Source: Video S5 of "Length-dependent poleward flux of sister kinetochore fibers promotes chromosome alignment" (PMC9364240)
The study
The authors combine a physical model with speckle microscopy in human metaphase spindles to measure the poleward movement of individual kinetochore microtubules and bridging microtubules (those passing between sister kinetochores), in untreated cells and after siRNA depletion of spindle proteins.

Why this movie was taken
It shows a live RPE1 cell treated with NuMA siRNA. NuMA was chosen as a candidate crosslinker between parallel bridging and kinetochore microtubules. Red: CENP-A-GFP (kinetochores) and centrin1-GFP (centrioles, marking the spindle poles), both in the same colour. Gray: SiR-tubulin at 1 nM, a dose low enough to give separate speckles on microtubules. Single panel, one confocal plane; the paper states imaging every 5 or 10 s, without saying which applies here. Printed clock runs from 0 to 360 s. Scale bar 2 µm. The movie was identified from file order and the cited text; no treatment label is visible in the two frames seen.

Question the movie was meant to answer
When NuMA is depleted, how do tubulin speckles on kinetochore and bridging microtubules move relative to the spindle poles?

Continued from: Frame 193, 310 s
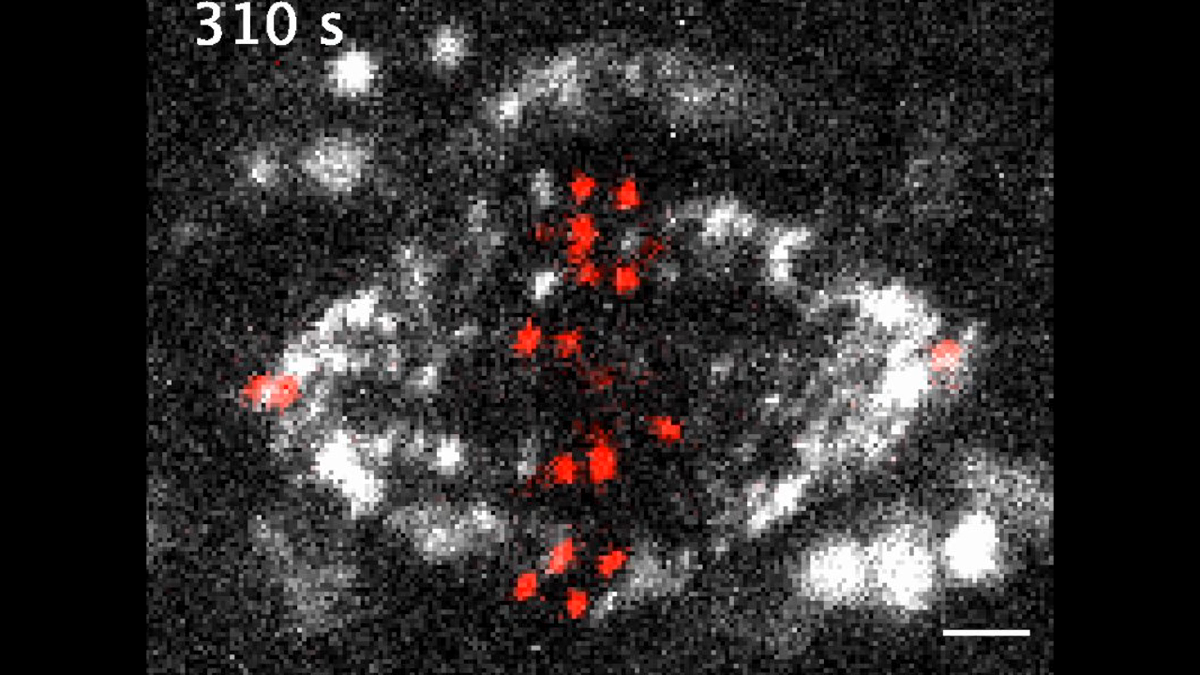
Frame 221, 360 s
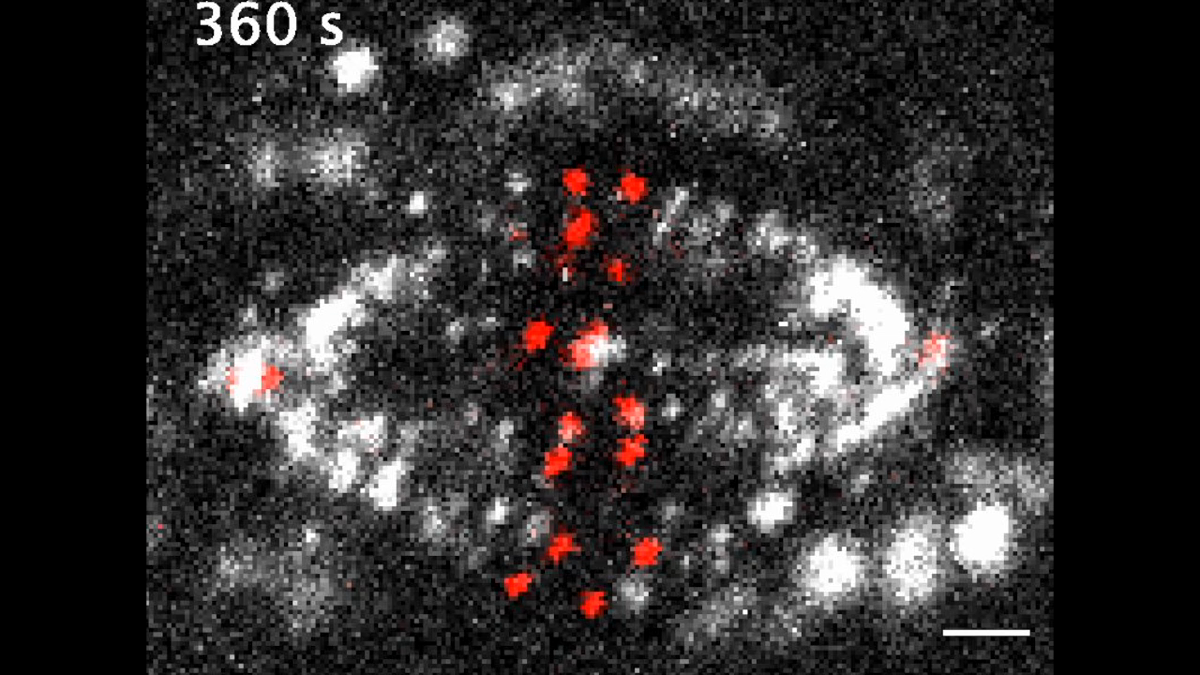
The sisters separate in several lower pairs at once, as they did at 90 to 110 s. From about 320 s, the lower mid-plate pair widens from about 0.9 to 1.7 µm and the two lower plate-end pairs from 1.2–1.3 to 1.8–2.0 µm; the outermost pair at the opposite end widens later and less. The same three lower pairs had reached 1.8 to 1.9 µm in the earlier episode and then relaxed, and the lower mid-plate pair stretched to 1.8 µm or more twice since. Another shared rise in tension therefore explains this at least as well as the start of anaphase, which the movie ends too soon to exclude. Poles stay about 15.3 to 15.5 µm apart, so spindle elongation is not responsible. Relative to the poles, mostly the sisters facing the brighter pole move, so their kinetochore fibers are probably shortening.

The upper mid-plate pair returns to about 0.75 µm off-centre. Bright tubulin now touches its sister facing the brighter pole, a kinetochore-fiber candidate without time to follow. A bridging candidate between lower sisters at 350 s disappears by 360 s. These views therefore leave flux in the two microtubule classes unresolved.

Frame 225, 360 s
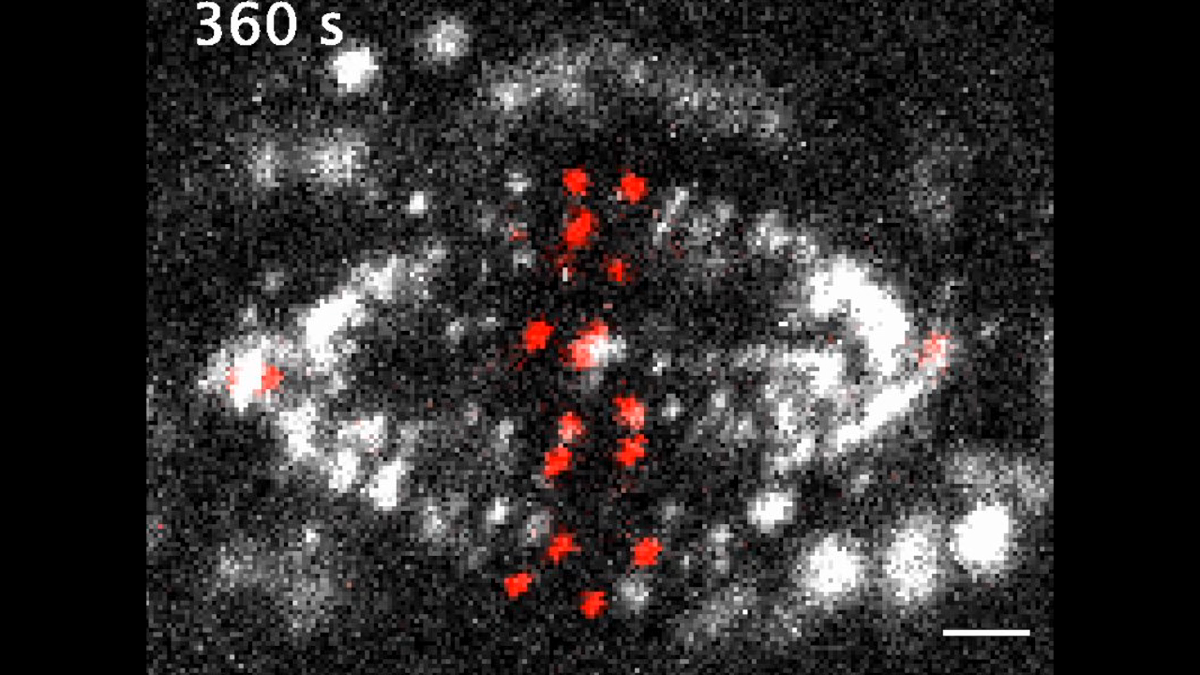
The spindle has not advanced: the clock still reads 360 s, and the kinetochores, both poles and every tubulin speckle keep the same positions and noise. This is one recorded moment held on display, so it shows neither whether the sisters go on separating nor how fast any speckle moves.

The held moment gives no firm sign of anaphase. Likely sister pairs in the lower plate are about 1.7 to 2.0 µm apart, close to the 1.8 to 1.95 µm they reached earlier before relaxing, and the upper mid-plate pair and those at the opposite end are only about 1.1 to 1.35 µm apart. At anaphase onset sisters separate abruptly and nearly together (PMC13061044, a fission yeast study), so this uneven spread fits higher tension on some chromosomes better, although early anaphase cannot be excluded. All sisters still lie close to the equator, and continued poleward separation of every pair would be needed to decide.

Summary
This RPE1 spindle stays bipolar, with its poles about 15 to 16 µm apart once both centrin1 signals are visible (10 s), while its chromosomes oscillate around the equator. Kinetochore fibers grow and shorten to move each sister pair. In other work, antiparallel bridging microtubules slide apart and can pass poleward movement to those fibers through crosslinkers.

The pairs do not move as one plate, but the two neighbouring pairs at the lower plate end oscillate in step. One mid-plate pair sits about 1.3 to 1.65 µm toward the fainter pole at 50–70 s, nears the midpoint by 120 s (0.4 µm), drifts to about 1.95 µm by 200 s and ends about 0.75 µm away. Most other pairs approach the midpoint by 220 s, scatter by 260 s, and some re-centre by 310 s. Three lower pairs stretch together to 1.8–1.9 µm at 90–110 s and relax, then widen again to 1.7–2.0 µm from 320 s. Tubulin still converges on both poles, so severe splaying is not evident, although depletion is unverified.

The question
The movie answers this only in small part. Averaged over the movie, the tubulin patterns of the two half-spindles shift apart between successive images, by about 0.4 µm/min per half near the kinetochores and 0.3 near the poles. Some poleward flow therefore persists after NuMA siRNA. The same average in another, probably untreated, cell of the study is about 0.35 µm/min. Both fall below the 0.8–1.5 µm/min quoted for this cell type (PMC12935310), probably because static and short-lived signal dilutes the average, so it cannot measure true flux or show slowing.

Single speckles vary: a bridging candidate at roughly 2 µm/min (20–30 s), a kinetochore-fiber candidate with two possible matches, one fast and one nearly still (50–60 s), and an unassigned speckle at about 1.2 µm/min (150–170 s) that then appears to stop. Others barely advance (180–210 and 270–310 s). These are short, hand-matched paths in one plane, and no speckle's microtubule class is secure. The movie therefore shows neither slowed flux nor a difference between kinetochore and bridging microtubules; many tracked speckles in both conditions are needed.

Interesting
1. One mid-plate chromosome stays on the fainter pole's side throughout (0.4 to 1.95 µm), while most neighbours cross or reach the midpoint. Its two fibers may differ in microtubule number or bridging coupling. The offset is fairly certain, the cause a guess. Three-dimensional kinetochore tracking with electron tomography, and comparison with controls, would test it.

2. Sister pairs appear to reverse in two orders: stretched (lower mid-plate pair, 80–120 and 180–220 s) or relaxed (upper mid-plate pair, 200–220 and 270–310 s). Either sister's fiber may switch first. Both orders occur in RPE1 cells in other work, with the leading sister first in about 69% of reversals and the trailing one in 21% (PMC12935310), so this is not by itself a NuMA effect. Confidence is moderate, because sister tilt and overlapping kinetochores affect spacing. Faster volumetric imaging with a plus-end marker such as EB3 would show which fiber switches first.

3. The lower pairs stretch together at 90–110 s and again after 320 s, and the two at the plate end move in step. Neighbouring kinetochores are correlated in other work, perhaps through crosslinks between their fibers (PMC12935310), so some coupling may survive NuMA siRNA. The shared stretching is fairly certain, its cause is not, and the last episode could still be early anaphase. Longer imaging with a cyclin B1 reporter, and neighbour correlations in control cells, would test both ideas.

